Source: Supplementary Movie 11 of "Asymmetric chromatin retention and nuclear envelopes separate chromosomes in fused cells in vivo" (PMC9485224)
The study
The authors use a pulsed laser to fuse neural stem cells (neuroblasts) with ganglion mother cells in intact, dissected third-instar Drosophila larval brains, and ask how chromosomes from the two cells behave in the hybrid. They also film unfused neuroblasts for comparison.

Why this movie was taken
It shows an unfused neuroblast expressing RNAi against centrobin (cnb), which encodes a centriolar protein, to examine centrosomes and centromeres when Centrobin is reduced. Cyan is EGFP::Cid, the centromere-specific histone H3 variant; white is cherry::Jupiter, a microtubule marker. The file opens with a title card, followed by a single merged view. According to the card, a green arrow marks the apical microtubule organizing centre (MTOC) and a red arrow marks Cid; the paper uses 'apical' for the centrosome destined for the apical cortex. Neighbouring tissue is also in view. Spinning-disc confocal, 60x objective; the frame interval is not given for this movie (30 s to 4 min across the study). Printed clock in h:mm:ss; printed scale bar 3 µm.

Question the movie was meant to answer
In a neuroblast with reduced Centrobin, where are the Cid clusters relative to the MTOCs over time, and how do the MTOCs themselves behave?

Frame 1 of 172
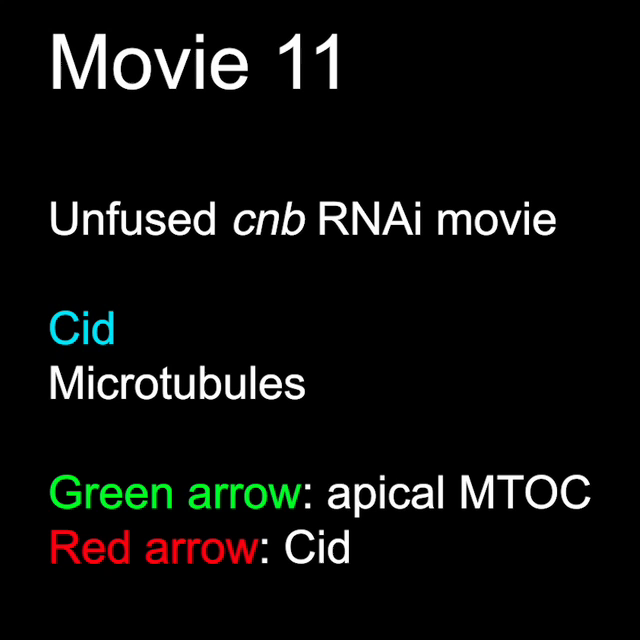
A larval neuroblast is a stem cell that divides asymmetrically, renewing itself and budding off a smaller ganglion mother cell from its basal side. In normal neuroblasts, other work shows that its two centrosomes behave differently after division. The one with the younger, daughter centriole carries Centrobin, keeps its pericentriolar material through interphase and holds a microtubule aster at the apical cortex. The one with the mother centriole sheds that material, falls quiet and drifts away, then regains activity as mitosis approaches and usually goes to the ganglion mother cell. Without Centrobin, the daughter centriole generally fails to keep its interphase aster, so both centrosomes can stay weak until they mature for mitosis.

The experiment asks whether losing this asymmetry also changes where centromeres sit. Cid marks centromeric chromatin, and Jupiter reports where microtubules are dense: asters, then spindle. Centromeres often stay clustered after anaphase has pulled them poleward, and an active apical aster could plausibly hold that cluster nearby through interphase. If so, Centrobin knockdown should loosen the pairing.

No cell is visible yet: this frame is only the title card, identifying an unfused *cnb* RNAi neuroblast, so its cell-cycle stage, MTOC activity and knockdown strength cannot be judged.

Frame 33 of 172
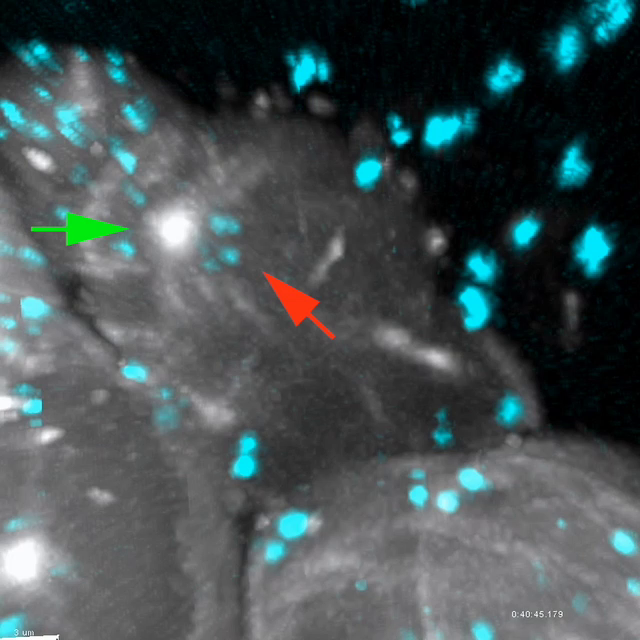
The neuroblast has probably just finished dividing, so its one strong microtubule-organizing centre is likely the spindle pole it has inherited rather than an aster rebuilt for the next mitosis. Jupiter is concentrated in a compact focus at the labelled apical MTOC. Roughly 14 µm away it forms a rod about 4 to 5 µm long, pointing into a small lobe at the opposite end of the cell. That rod looks like the bundled central spindle or midbody left between a neuroblast and a new ganglion mother cell; the study's unfused wild-type neuroblast leaves a very similar one in the minutes after telophase.

The arrowed Cid signals form a few small clusters about 2.5 to 3 µm from the apical MTOC, on the side facing the cell interior. Anaphase would leave the centromeres close to their pole in just this way, so the pairing need not mean that microtubules are still holding them. Nor does the strong focus show that the knockdown failed, because spindle poles mature in mitosis without Centrobin's interphase role. What the aster does as interphase begins will be the informative part. A shorter Jupiter rod elsewhere may be a remnant of another division.

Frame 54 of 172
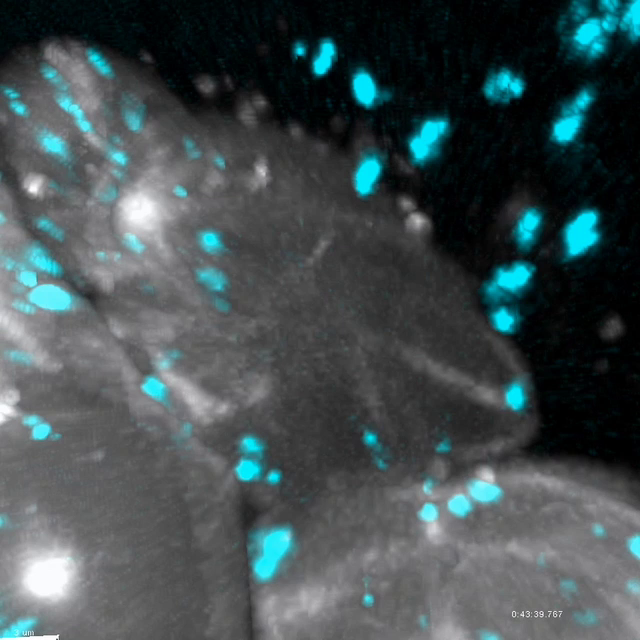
The apical MTOC and the centromeres have moved apart over about three minutes, so in this Centrobin-depleted neuroblast their post-division pairing looks loose rather than fixed. The aster shifted about 2 µm away from the cell interior, while what are probably the same Cid clusters now form a more stretched row deeper in the cell, about 4 to 5 µm from it instead of under 3 µm. A wandering centrosome, a rotating or re-expanding nucleus, or both would do this if the microtubule hold on the centromeres were weak, as reduced Centrobin could make it. In the study's unfused wild-type neuroblast filmed with Cid and histone, the cluster stays on the apical side of the growing nucleus after division, but that film has no MTOC marker to measure against.

The MTOC persists but its Jupiter focus is dimmer, as expected when a spindle pole sheds material after mitosis, although a focus shift could also dim it. The thick rod has thinned into a strand running to the tip of the small basal lobe, which fits a midbody bundle drawn out and dismantled as the daughter separates. No second MTOC is secure.

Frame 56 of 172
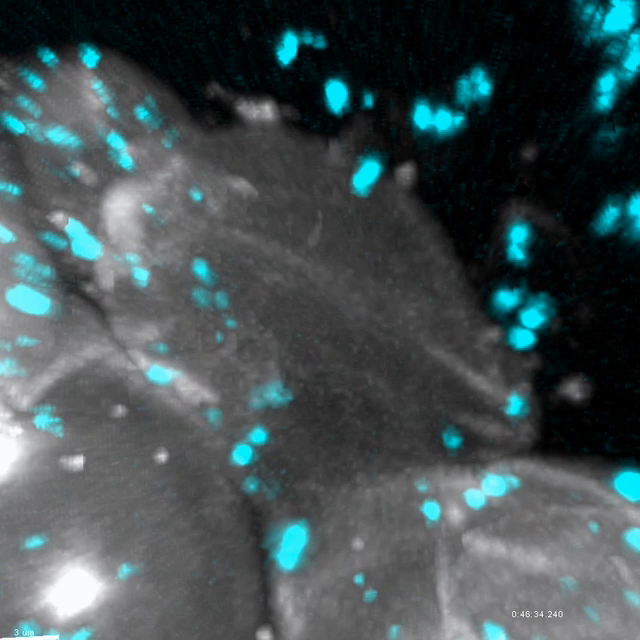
The apical MTOC has lost its compact shape over about three minutes, as the neuroblast moves from mitotic exit into interphase. Jupiter there has gone from a round focus to a dimmer, elongated patch along the cell edge, so the centrosome has probably shed pericentriolar material and nucleates and anchors fewer microtubules. That fits a daughter centrosome failing to hold its aster when Centrobin is low, but spreading alone is not diagnostic: in the study's wild-type neuroblast the apical focus also broadens into a cap after anaphase, and that cap is still there more than six minutes later. What happens to the patch next matters more than its shape now.

The neighbouring cell has an intense aster and a second one coming into view, which argues against general bleaching; it may be preparing for mitosis, so it is not a stage-matched comparison. The Cid clusters now appear as about five smaller spots, roughly 6 to 8 µm from the fading MTOC, so the clusters may be loosening or the nucleus turning, although a different optical section could also resolve more spots. Long faint microtubule bundles still run from the apical side to the basal lobe, probably what remains of the midbody connection. No spindle is present to drive the wider gap.

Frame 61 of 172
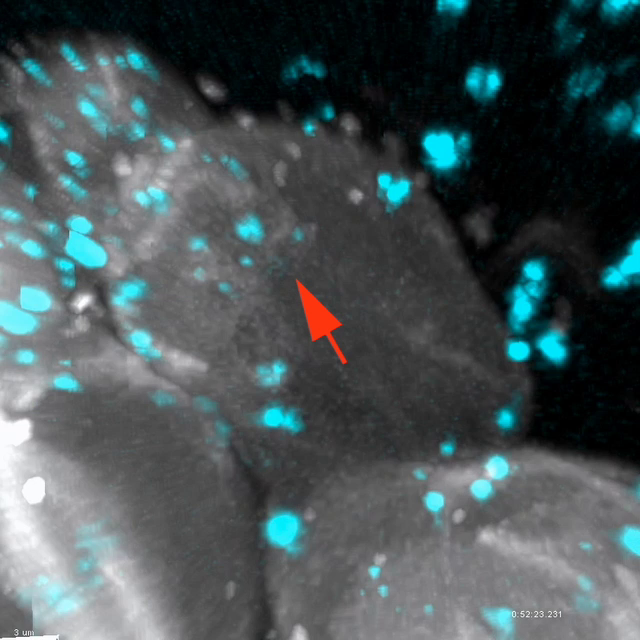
The neuroblast no longer has a recognisable apical MTOC about six minutes on, and its centromeres are spread out with no bright aster beside them. The elongated patch is now only diffuse, mottled Jupiter at the cell's edge. Since the marked aster was at its strongest just after division, it has dispersed within about twelve minutes of early interphase, when a normal daughter centrosome would keep an aster; that fits low Centrobin, though the centrosome could also have left the imaged depth. The long microtubule bundles toward the basal lobe have thinned too, as expected when a midbody connection is dismantled.

The Cid signals first regrouped near the arrow by about three minutes, then appear as one larger cluster with several small spots scattered around it. Without a strong aster, the nucleus may be turning or its centromere clusters drifting, but spot identities cannot be followed across these intervals.

The neighbouring cell meanwhile has probably entered mitosis: two intense asters at opposite ends are replaced by broad Jupiter fibres with Cid signals among them, as in a spindle. Its compact aster therefore vanished by turning into a spindle, so its loss gives no sign that the imaging changed.

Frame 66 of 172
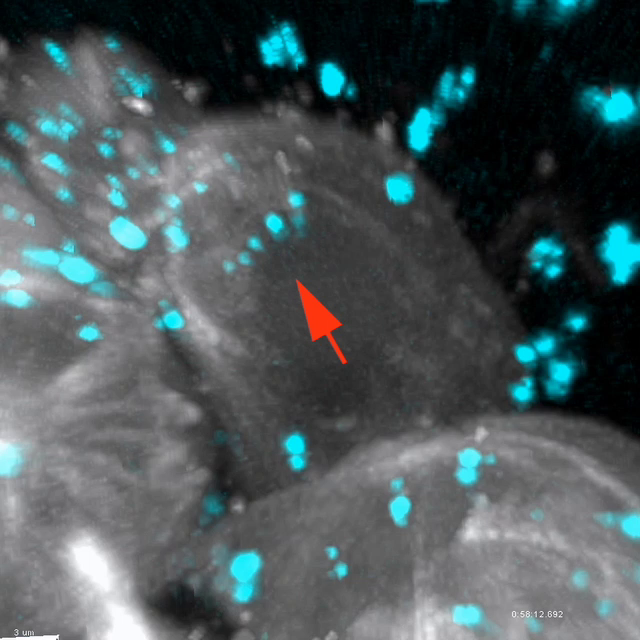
The neuroblast still has no strong apical MTOC, yet its centromeres have gathered into an ordered arc, so they can hold a one-sided arrangement without a visible aster beside them. By about three minutes the scattered Cid spots had moved closer together near the arrow; now about five or six form a curved row along the edge of a Jupiter-poor region that is probably the nucleus. Centromeres tethered at the nuclear envelope, or left in their post-anaphase arrangement, would give this pattern as the nucleus turns. A metaphase plate is unlikely, because no spindle flanks the row.

A small Jupiter focus with faint strands appeared on the opposite side of the arc from the cell's Jupiter-rich side, then was gone three minutes later. It could be a weak, wandering centrosome, as expected with low Centrobin, but one sighting cannot identify it.

The neighbouring cell has probably gone through anaphase: its broad spindle is reduced to a thick, bright Jupiter bundle, like a central spindle at cytokinesis. Dense microtubules therefore remain easy to detect, although tissue movement may still hide this cell's MTOC out of plane.

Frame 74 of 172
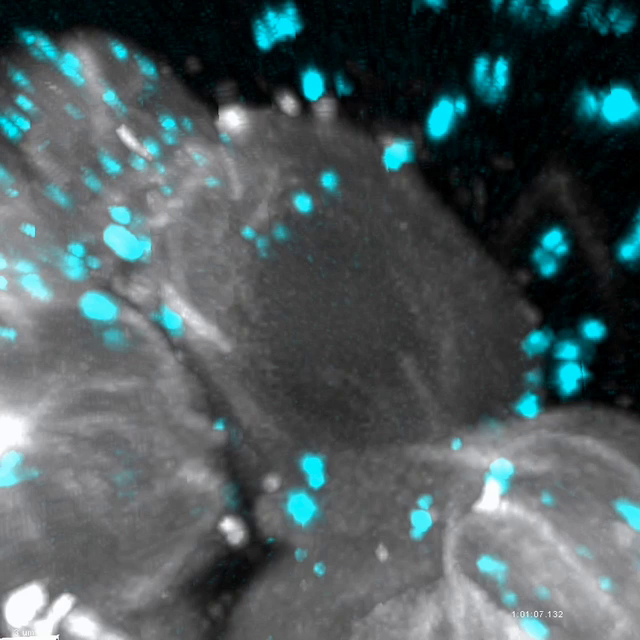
The neuroblast keeps its centromeres on one side of the probable nucleus for another three minutes, so the arrangement outlasts the visible aster. About five Cid clusters still line the same edge of the Jupiter-poor region, in a looser row with two brighter clusters and a fainter group. Attachment of centromeres at the nuclear envelope could preserve this order, although an MTOC outside this plane could still contribute.

Compact Jupiter foci have appeared along the cell's outer edge, the brightest roughly 5 to 6 µm from the Cid row, with faint strands between them. One may be a centrosome regaining microtubules, but several similar foci, and another in the gap between cells, make neighbouring cell remnants equally plausible. No spindle has formed.

The neighbour that probably just divided now shows an intense aster with Cid beside it. It thus keeps, a few minutes after its own division, the kind of MTOC and centromere pairing that the marked neuroblast had at the start and then lost. Whether that neighbour carries the knockdown is unknown, so it is not a true control.

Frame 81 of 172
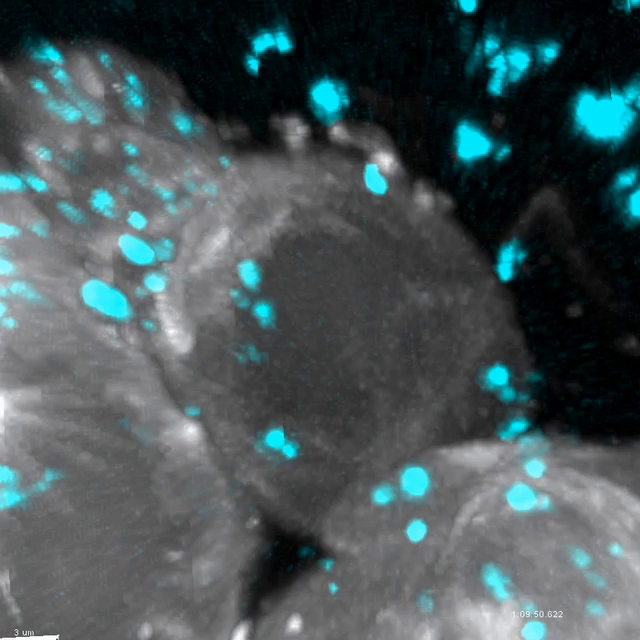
The neuroblast's nucleus is probably turning as a unit, carrying its clustered centromeres with it. Over about nine minutes, mostly in the last six, two brighter Cid clusters and a fainter group shift around the rim of the Jupiter-poor region, from near the outer surface toward the neighbouring tissue. They move farther than the slight tissue drift and stay along one rim, as expected if centromeres are anchored at the nuclear envelope, although a changing optical section could add to the shift.

Jupiter now forms short curved strands around that side of the nucleus, so cytoplasmic microtubules, perhaps with motors, could be turning it. No compact apical MTOC lies beside the centromeres, and no spindle has formed, so mitosis has not visibly begun.

The Jupiter foci along the outer edge change number and position, sit on or outside the cell, and include one beside a separate Cid signal. I now think they more likely belong to surface cells or remnants than to a centrosome regaining microtubules.

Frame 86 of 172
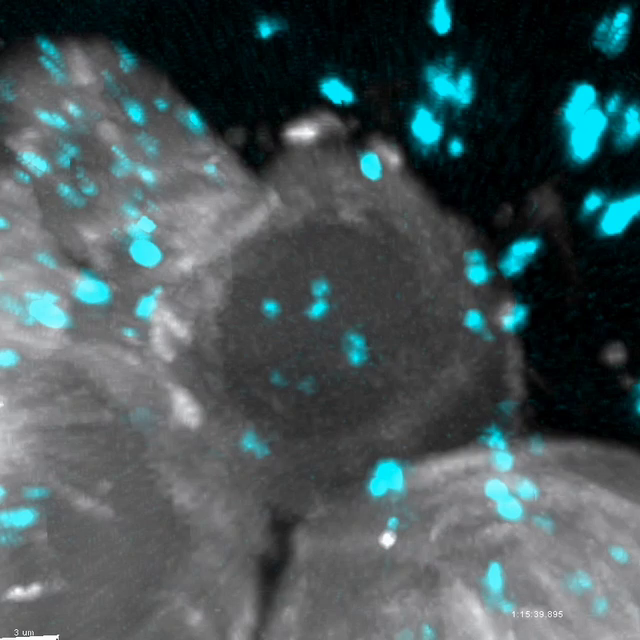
The neuroblast's centromeres have left the nuclear rim and now lie across the face of the nucleus, a few micrometres farther in after about six minutes. At about three minutes the Cid clusters were still near the side facing neighbouring tissue; now three brighter clusters, some looking double, and a faint group spread toward the middle. If they remain attached to the envelope, continued rotation could have brought that patch to the top or bottom of the nucleus, where it appears central. Release into the interior or a changed optical section would look similar, so my description of them keeping to one rim no longer holds.

Jupiter is still largely excluded from a rounder, clearer nucleus, and no spindle has formed, so the envelope is probably intact. A small Jupiter focus near the outer edge at three minutes, far from these centromeres, is no longer evident; it could be a weak centrosome passing through focus. No stable apical MTOC accompanies the centromeres. The new Cid spots along the outer edge probably belong to another cell.

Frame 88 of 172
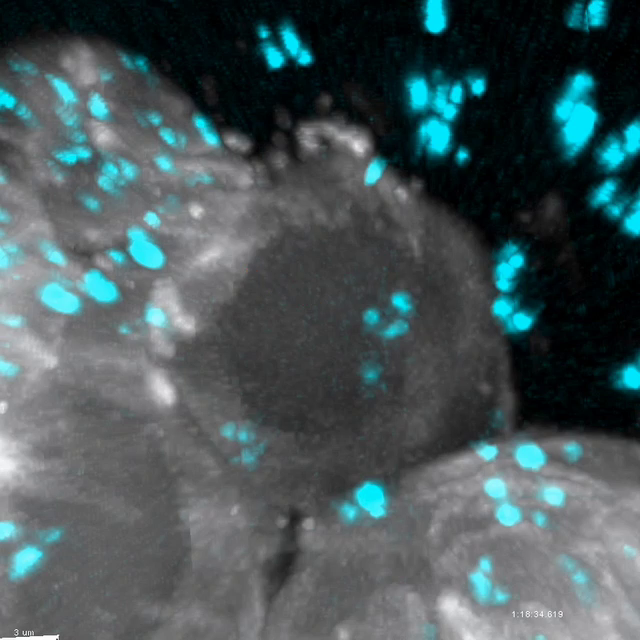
The nucleus probably keeps turning, carrying its centromeres across its face and on toward the side facing the cell's outer surface. In about three minutes the Cid clusters moved roughly 4 µm, against a slight opposite drift of the tissue. They drew into a compact group of three with a fainter one behind, near the boundary of the Jupiter-poor region. Arrival at the opposite side fits centromeres attached to a rotating envelope better than release into the interior, the alternative I left open. The tighter grouping may be the patch seen more edge-on, though a changed optical section could bring in different clusters.

No apical MTOC holds them there: near this side Jupiter shows only a faint strand and a small dim focus at the cell margin. With low Centrobin, weak anchoring to an aster could let the nucleus tumble. The study's unfused wild-type neuroblast supports that reading, since its Cid cluster stays on the apical side of the nucleus for nearly half an hour after division; one cell of each kind cannot prove it. Jupiter stays excluded from the nucleus and no spindle has formed. The outer-edge Cid spots now lie outside the cell margin, supporting their assignment to another cell.

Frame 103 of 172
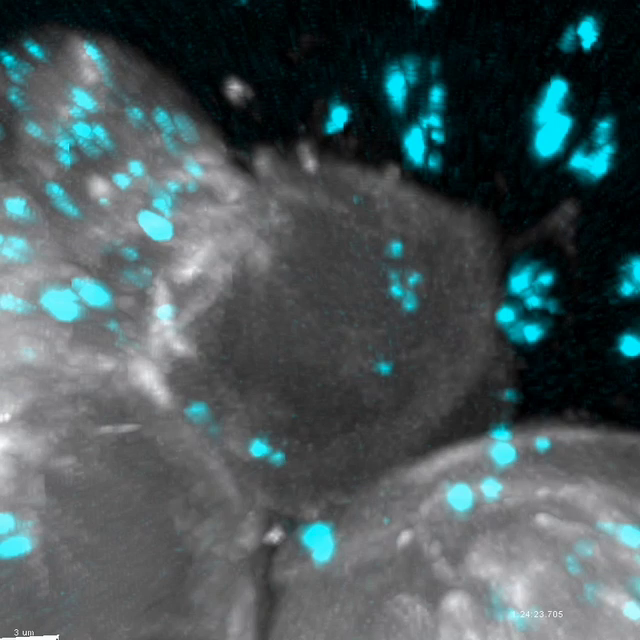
The neuroblast's centromeres stay on the side of the nucleus facing the cell's outer surface, but their compact group loosens, so the nucleus is probably still turning or its centromere clusters are spreading along the envelope. The authors' arrow confirms that the group I followed is the Cid in question. Over the first three minutes, two or three clusters moved a few micrometres along this side, with a fainter set behind. By six minutes a cluster of about four lies between one single spot ahead and another well behind. A changed optical section could also redistribute them.

No compact MTOC accompanies them. Jupiter is strongest in thick strands on the opposite side, toward the neighbouring tissue, although some of these may belong to adjacent cells. The Jupiter-poor nucleus now has a blurrier boundary and a faint haze inside. That could be the envelope starting to leak as mitosis approaches, or simply a section nearer the nuclear surface; without asters or a spindle, I cannot call mitotic entry.

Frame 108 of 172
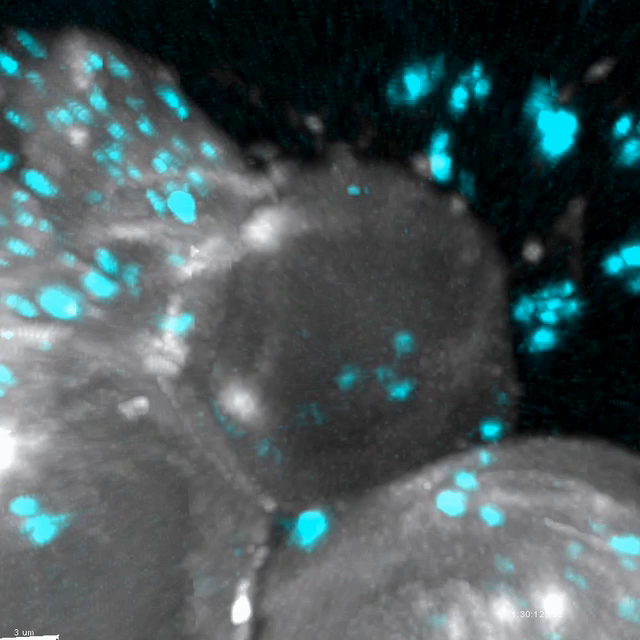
The neuroblast now appears to be maturing two centrosomes together, as expected when mitosis approaches. Two compact Jupiter foci flank the nucleus on the side facing neighbouring tissue, roughly 9 µm apart. Both were weaker about three minutes earlier, the one deeper in the cell barely visible, and both brightened by six minutes. Recruitment of pericentriolar material would let both centrosomes nucleate more microtubules, and in other work this mitotic maturation does not depend on Centrobin's interphase role. A normal neuroblast would already hold one strong apical aster at this stage, as the study's wild-type cell does well before its spindle forms, so the late, paired brightening is what reduced Centrobin would predict. A shift in optical section could add to it, and the other focus, at the margin with neighbouring tissue, is less securely this cell's.

The Cid clusters moved several micrometres along and inward from the outer-surface side, and about four now lie well away from both foci. Neither MTOC therefore holds the centromeres close. Jupiter stays excluded from a clearly bounded nucleus and no spindle has formed, so the blurred boundary I noted before was probably a focus effect rather than envelope leakage.

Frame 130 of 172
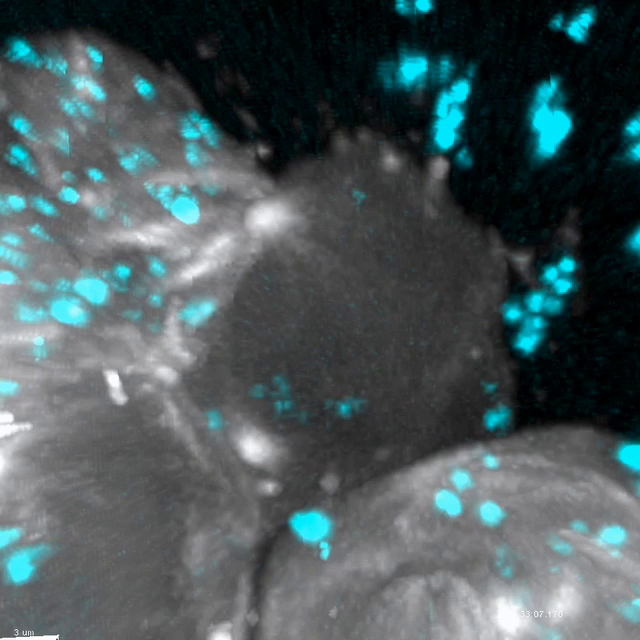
The neuroblast's two centrosomes are moving apart while both stay active, which fits centrosome separation before mitosis better than interphase aster upkeep. In about three minutes by the printed clock, the deeper Jupiter focus moved roughly 2.5 to 3 µm away from the one at the margin with neighbouring tissue, while nearby structures moved little. Their spacing grew by about a third, from 9 to around 12 µm. Motors pulling on or sliding astral microtubules could drive this. The marginal focus now sends faint strands into the cell, supporting its assignment to this neuroblast.

The arrowed Cid clusters now form a dimmer, looser row nearer the deeper MTOC, the closest about 3 µm away. Nuclear turning could bring them there, so proximity alone does not show tethering, and different clusters may be in focus. The nuclear boundary is less distinct, but without a spindle or aligned centromeres, envelope breakdown cannot be called.

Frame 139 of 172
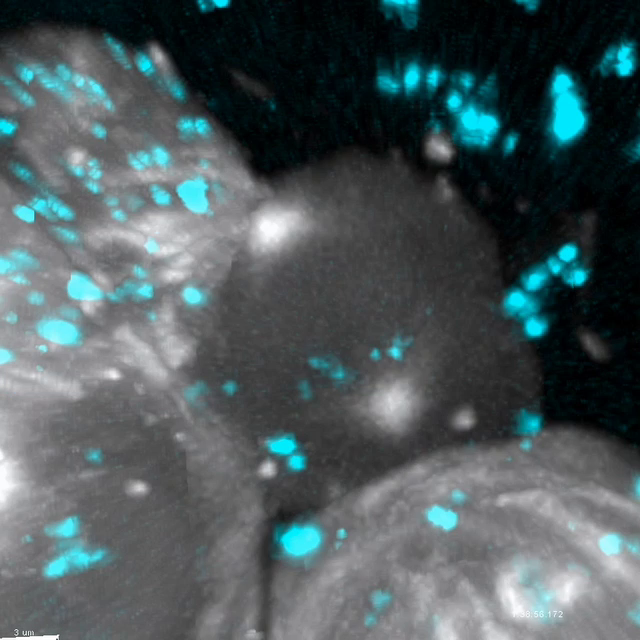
The neuroblast's centrosomes are taking up nearly opposite positions around the nucleus, the arrangement from which a bipolar spindle is usually built. Over almost six minutes the deeper MTOC travels around the nucleus toward the outer-surface side. It moves only 1 to 2 µm in the first half, then about 6 µm in the second, while the MTOC beside the neighbouring tissue mostly drifts with that tissue. Their straight-line spacing stays near 11 to 12 µm, so the gain is in angle around the nucleus. Both asters become larger and brighter, so maturation probably continues despite low Centrobin.

The Cid clusters shift less than the moving MTOC and spread into a loose row across the line between the two, the nearest still about 3 µm from the deeper aster. The MTOC has therefore moved past them rather than carrying them as a fixed group. The nuclear boundary is fainter, which could mean early envelope breakdown or a different optical section; no spindle is visible.

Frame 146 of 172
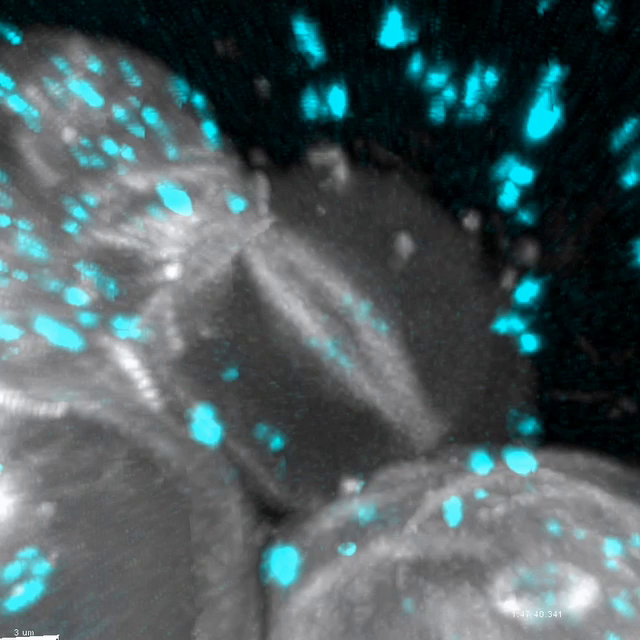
The neuroblast has entered mitosis and built a bipolar spindle, so both centrosomes became working poles despite low Centrobin. About three minutes in, two round asters still sat on opposite sides of the Cid row with no spindle between them; by about six minutes, Jupiter-rich fibres joined the poles. The nuclear envelope must have opened enough in that window for microtubules to reach the chromosomes, so the fading boundary I noted before was probably close to breakdown.

Over the last three minutes, the broad spindle narrows into two thick bundles, roughly 13 to 14 µm pole to pole. The centromeres gather into two groups across its middle, about equally far from each pole, as expected when kinetochores on sister chromatids pull toward opposite poles. Each group is slightly stretched along the axis but has not split poleward, so this is late prometaphase or metaphase. The compact asters are no longer obvious, either because microtubules now concentrate in the spindle or because the poles lie off-plane.

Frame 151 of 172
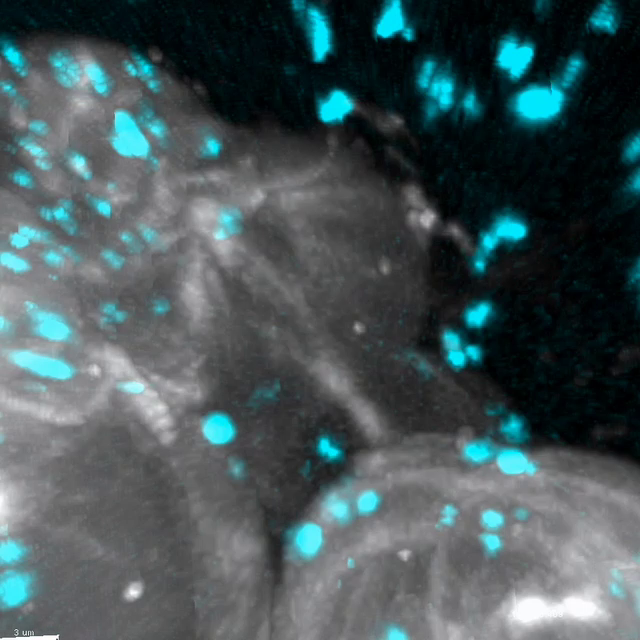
The neuroblast has gone through anaphase and is dividing asymmetrically, so low Centrobin has not blocked spindle function here. By the first new time point, just under three minutes later on the clock, the two Cid groups have gone from the spindle's middle, and Jupiter has faded and narrowed toward the basal end. About three minutes after that, the broad spindle is reduced to a strand ending in a denser rod about 5 µm long, resembling a central spindle bundled between separating chromosomes.

The outer margin now dips roughly level with that rod, probably a cleavage furrow. The dip lies nearer the pole farther from the neighbouring tissue and sets off a small lobe there, as in normal asymmetric division.

A Cid cluster has arrived beside the opposite, apical pole, where a Jupiter-rich aster sends out strands only 1 to 2 µm from it; anaphase has thus put centromeres and apical MTOC back together. A spot already lay near that pole at metaphase, but the signal there is now about twice as large. A faint Cid group in the basal lobe, 12 to 13 µm away, may be the matching sister set. I did not see the sisters separate, and a tilted or shifted section could hide part of the spindle.

